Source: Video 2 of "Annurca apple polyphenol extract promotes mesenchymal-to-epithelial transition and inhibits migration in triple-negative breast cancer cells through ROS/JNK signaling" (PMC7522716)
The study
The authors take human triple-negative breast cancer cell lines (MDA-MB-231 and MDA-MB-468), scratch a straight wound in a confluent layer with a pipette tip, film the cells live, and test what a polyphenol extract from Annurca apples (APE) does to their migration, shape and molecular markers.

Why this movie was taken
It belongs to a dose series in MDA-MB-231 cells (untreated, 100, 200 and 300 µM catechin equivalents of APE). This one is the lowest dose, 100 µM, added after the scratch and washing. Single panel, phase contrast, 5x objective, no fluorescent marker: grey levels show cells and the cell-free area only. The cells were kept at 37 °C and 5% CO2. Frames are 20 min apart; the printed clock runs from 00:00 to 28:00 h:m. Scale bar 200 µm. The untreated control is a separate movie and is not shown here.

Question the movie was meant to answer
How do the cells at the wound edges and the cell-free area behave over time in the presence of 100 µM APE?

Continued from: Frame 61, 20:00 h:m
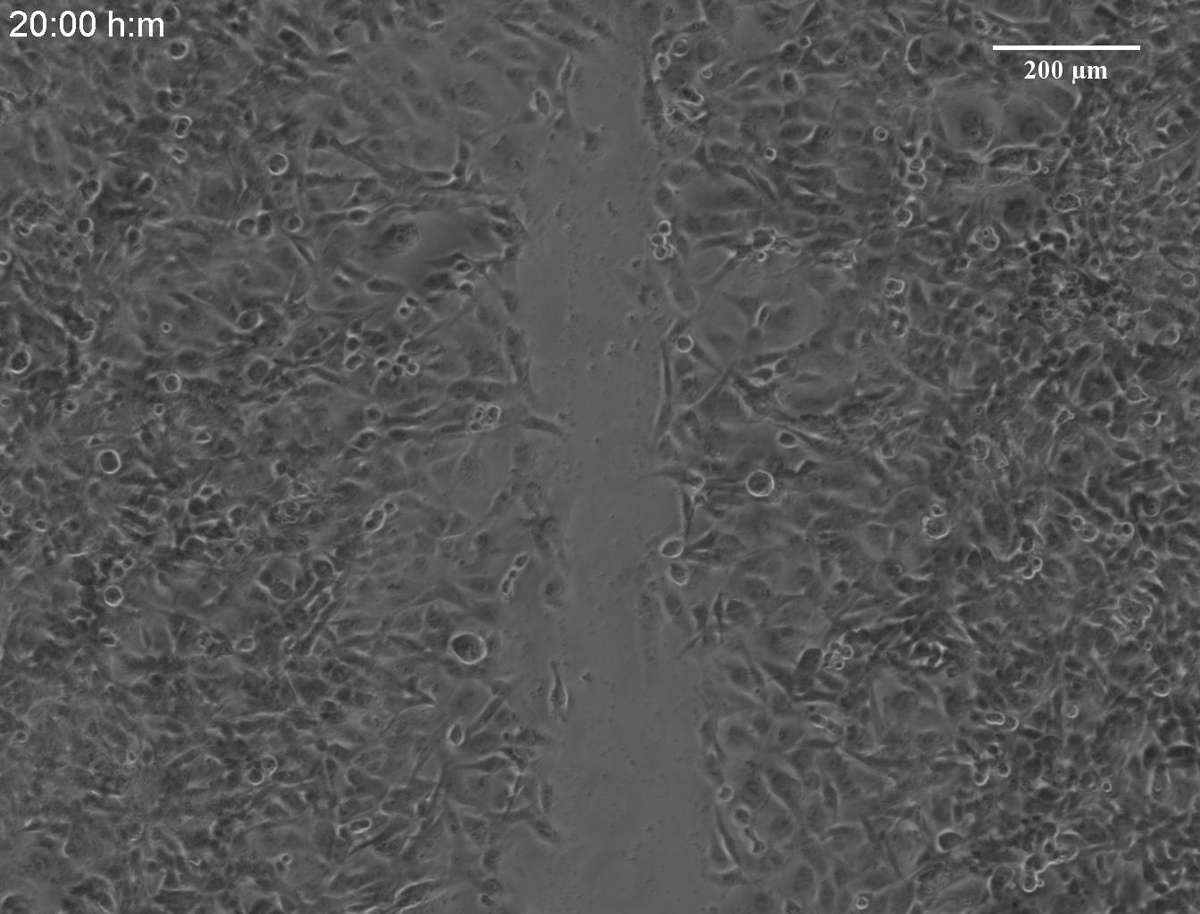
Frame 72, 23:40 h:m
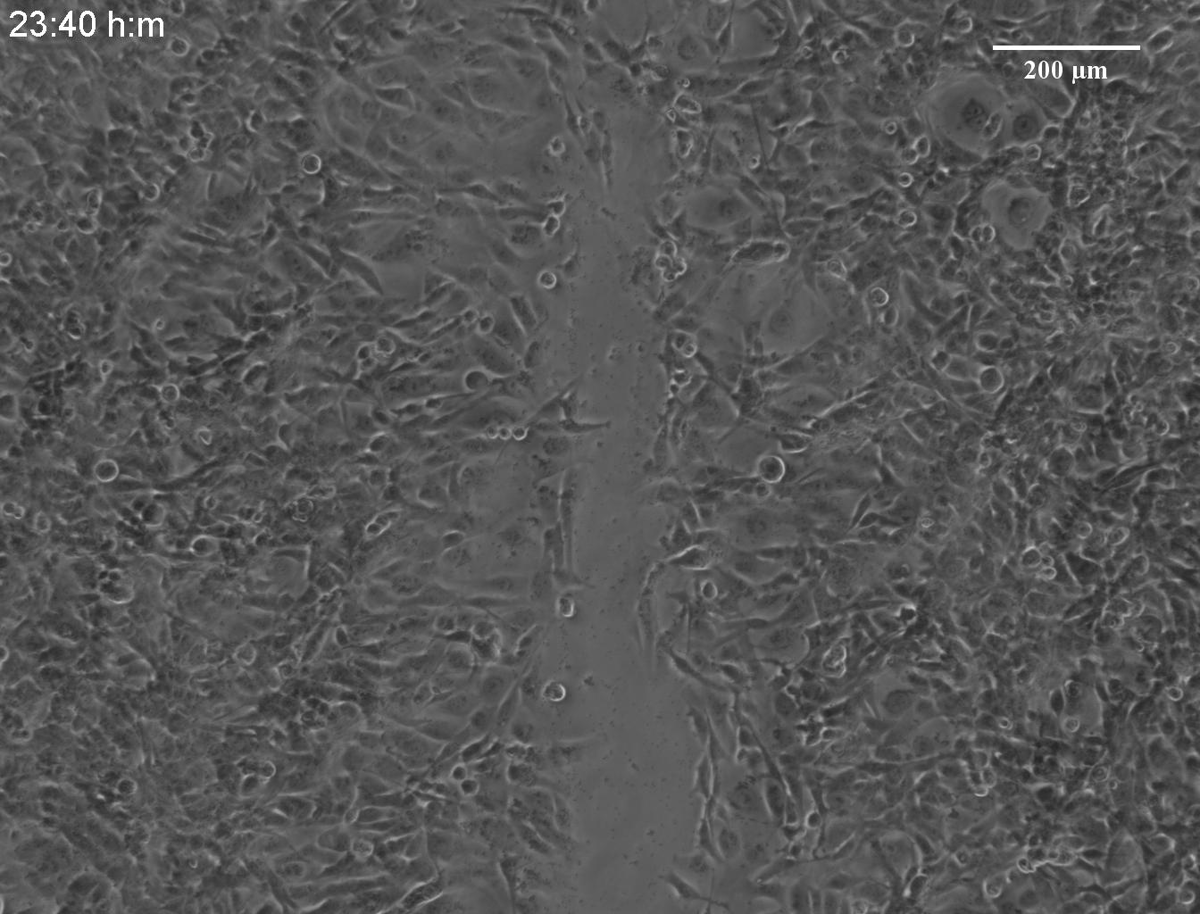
The fronts are still converging, but more slowly: the average gap falls from about 0.17 to 0.11 mm, or roughly 6 to 8 µm per hour per side. The slowing therefore looks more real than it did earlier. Edge cells still protrude, so this is not a general loss of motility; crowding, edge-parallel alignment, cell rounding, ageing medium or APE could contribute, and only the control can separate them.

Spindles from one margin reach deep into the gap, and near one end the two fronts almost meet. On the opposite margin, long spindles line a curved border, probably under tension.

Behind one front, the big cell that rounded by 19:20 broke up between 20:40 and 21:00. It was a smooth sphere for about 1.5 h, then several lobes spread out from a common knot, and by 22:00 at least two of them were separate, compact cells. Division of a very large, probably polyploid, cell fits this best, possibly into more than two daughters, although crowding by neighbours prevents a sure count. The lone cell rounded by about 22:00 beside its margin and remains round; an edge cell close by rounded at 21:40 and is still compact, and neither has visibly divided. Across the wound, the large round cell persists, strengthening the case for arrest or poor adhesion.

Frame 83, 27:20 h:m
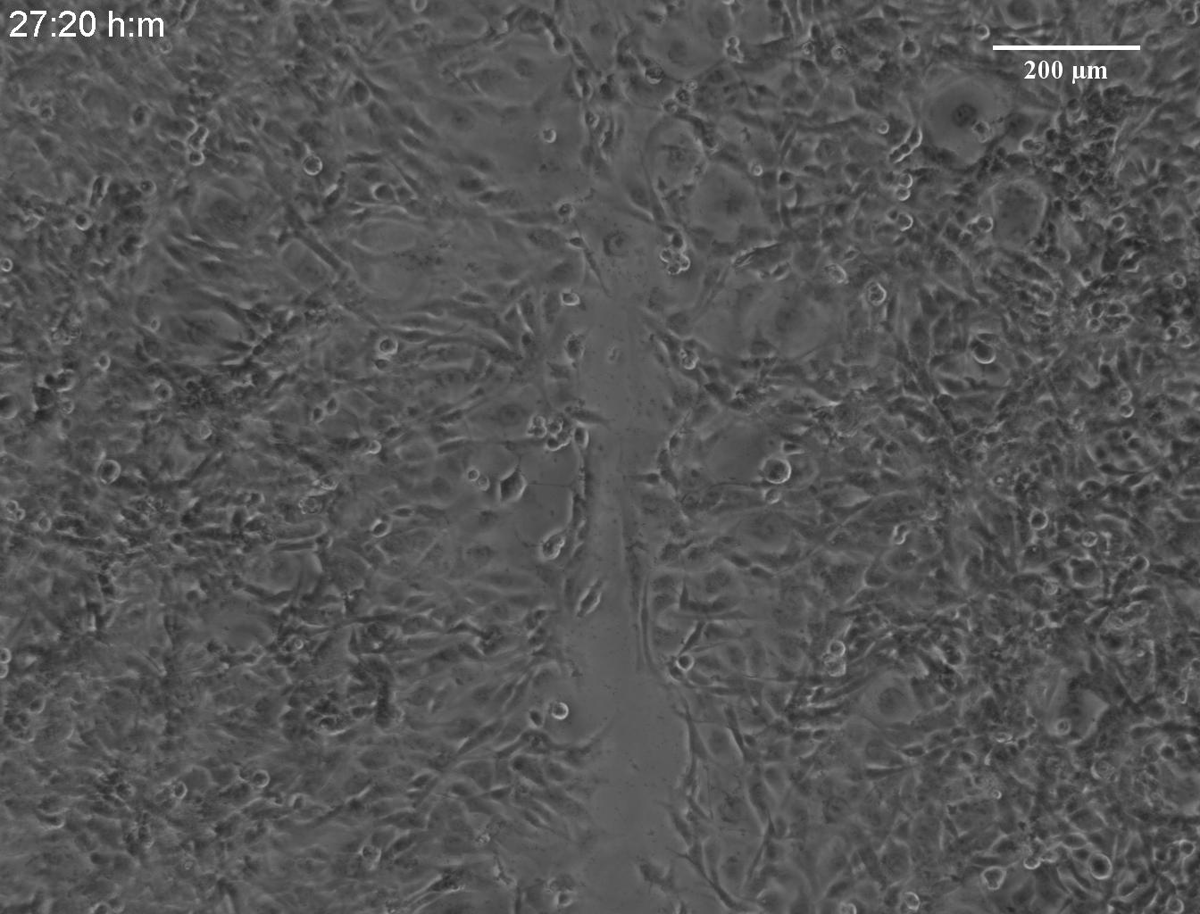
The fronts have now met at one end of the wound, while cells elsewhere are still crawling inward. Near that end, a large, flat cell with a visible nucleus has been lying across the former gap since about 25:20 to 26:00, and spindles from both sides reach around it. One broad cell can cover as much substrate as several spindles, so closure there probably combines migration with spreading.

The remaining gap averages roughly 0.07 mm, down from 0.11, or about 6 µm per hour per side: the late slowing persists without becoming arrest. In the narrow middle, very long spindles lie parallel to the border, probably under tension or guided by neighbours.

Just behind that border, flat cells have let go. One pulled in its lamella from about 26:20 and was compact by 27:00; a second had collapsed by 27:20, leaving a long fibre to the border spindles and a smooth, bare-looking patch. Mitotic entry or loss of adhesion could cause this, and it may reopen covered substrate behind the front. The edge cell that rounded at 21:40 had re-spread by about 24:20 and then became a spindle, so rounding there was reversible without visible division. The lone cell remains round after more than 5 h, making simple mitosis less likely, and the big round cell across the wound also persists. Without the control, neither the slowing nor these fates can be assigned to APE.

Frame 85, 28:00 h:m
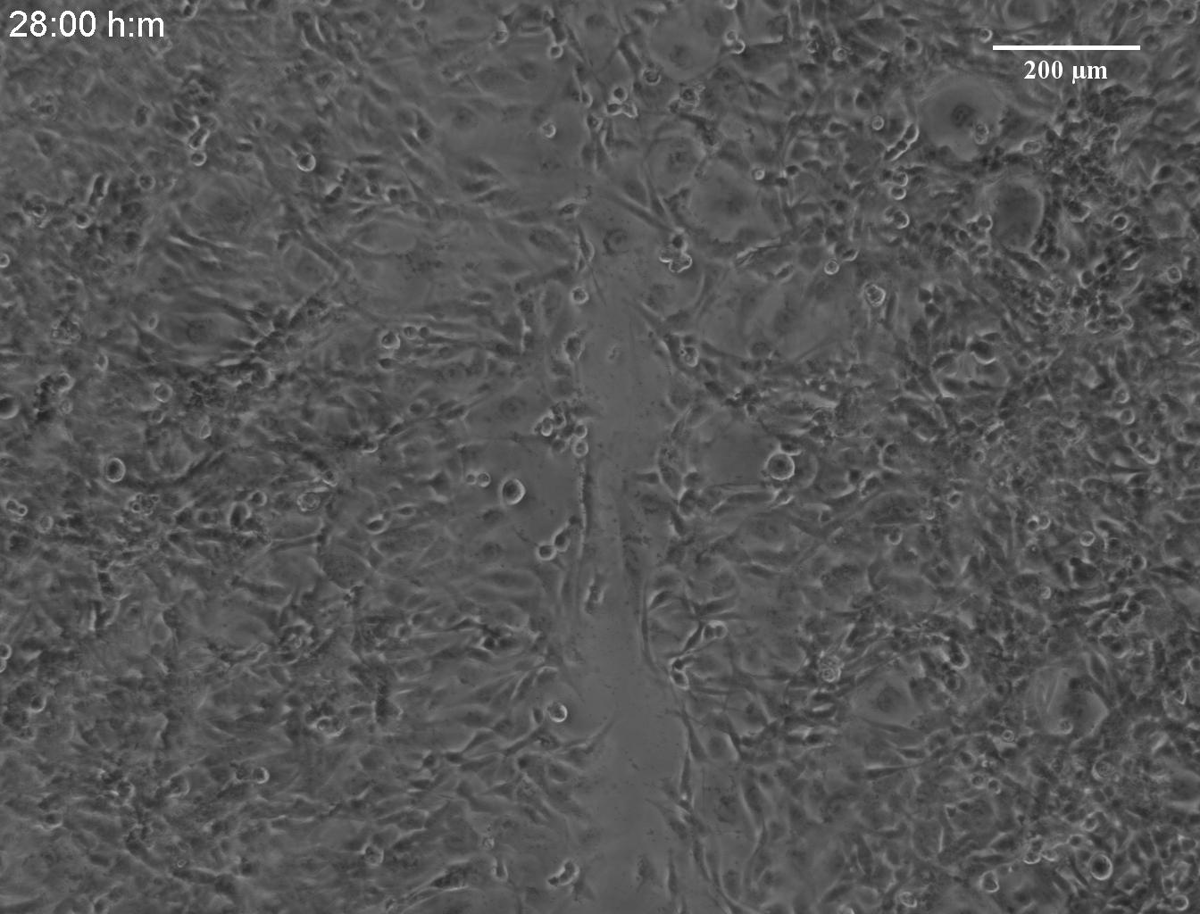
The sheet has almost closed the wound, but closure is incomplete at the end of the movie. The gap still averages roughly 0.07 mm; at the late pace each front would move only about 4 µm in 40 min, too little to resolve along ragged edges. Overall the cells have covered about 90% of the original 0.8 mm, so 100 µM APE does not prevent migration.

Individual cells remain active. Just behind one margin, the angular cell that had let go by 27:20 pulled in most of its corners and is nearly a sphere, as in mitotic entry or loss of adhesion. The patch it left beside the border still looks bare. Nearby, the compact cell that had rounded by 27:00 became two round bodies by 27:40, which suggests division after about an hour. At the closed end, a cell contracted into a dark, angular body at 27:40 and stands as three bright bodies at 28:00. Division into three is possible, but so is contraction of overlapping neighbours, and one 20 min step cannot decide. Behind the opposite margin, a bright pair became a knobbly cluster, perhaps apoptotic blebbing, while the large round cell there still has not divided. Neighbours stay spread, so death looks scattered; comparison with the control must decide APE's contribution.

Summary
Wounding gave MDA-MB-231 cells a free edge, and they closed the gap mainly by crawling, probably through Rac-driven protrusion, integrin adhesion and myosin contraction (not imaged). At 00:00 the gap was about 0.8 mm wide, with rounded, clumped cells on its margins. By 03:00 many edge cells had become spindles or thin, spread cells, and each front had advanced about 50 µm. The fronts moved at roughly 15 to 20 µm per hour per side until about 15:00, leaving 0.30 mm. They then slowed to 10 to 14 µm per hour until 20:00 and roughly 6 to 8 µm per hour afterwards.

The margins stayed ragged but largely continuous, as expected of weakly coupled mesenchymal cells; few cells separated. Later, many spindles lay along the border while others still pointed inward. Some cells rounded and divided, or rounded and re-spread; others stayed round for many hours, and a few broke into lobes or bleb-like clusters. The fronts met near one end by 27:20, and roughly 0.07 mm remained on average at 28:00.

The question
With 100 µM APE, cells at both edges elongate, protrude and migrate inward, covering about 90% of the cell-free area in 28 h without completely closing it. The frames at 00:00, 07:40, 15:00, 23:40 and 28:00 show the gap narrowing from about 0.8 to 0.53, 0.30, 0.11 and 0.07 mm. This describes edge behaviour clearly, but one movie answers the question of an APE effect only partly.

The untreated control of the same series (Supplementary Video 1) helps. Its wound began narrower, about 0.56 mm, and its fronts moved at about 11 µm per hour per side until 20:00, then at about 5. The 100 µM fronts were therefore not slower; both fields had closed about 60% of their gap by 15:00 and roughly 80% by 20:00. The control also slowed late, so crowding or narrowing of the gap is enough to explain slowing without APE. The control was almost closed at 28:00, but it had less far to go. Higher doses differ more: the gap at 28:00 was still about 0.44 mm of 0.98 at 200 µM and 0.50 mm of 0.93 at 300 µM. With one field per dose and unequal starting widths, a small effect at 100 µM cannot be excluded, and division may have contributed to filling the gap.

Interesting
Very large, flat cells, some with visible nuclei, lie behind the fronts at 23:40 and 28:00, and one helped bridge the wound. They may be polyploid cells that cover substrate by spreading. At least two large cells rounded and then broke into several lobes (about 09:20 and 21:00), as in irregular or multipolar division; in other work about 35% of MDA-MB-231 cells carry extra centrosomes [PMC12121739]. Giant flat cells are present in the control too, so APE is not needed for them. Ploidy and spindle shape are guesses. DNA and centrosome labels with tracking, with and without APE, would test them.

One large cell behind the front rounded at about 13:20 and stayed round to 28:00, far longer than a usual mitosis. Mitotic arrest, poor adhesion or slow death are possible. A cell in the control also stays round for about 15 h, so this fate does not require APE; only its frequency could be dose-dependent. Histone-FP imaging, phospho-histone H3 and a caspase reporter, counted across doses, would separate the causes.

Spindles increasingly align along the border as closure slows. Tension or contact guidance between neighbours could turn their polarity away from the gap. Edge texture turns toward the border late in both this movie and the control, so the alignment is probably a feature of narrow gaps rather than of APE; its causal link to slowing is weak. Actin and phospho-myosin imaging, laser cuts of the border and mild ROCK inhibition would test it.

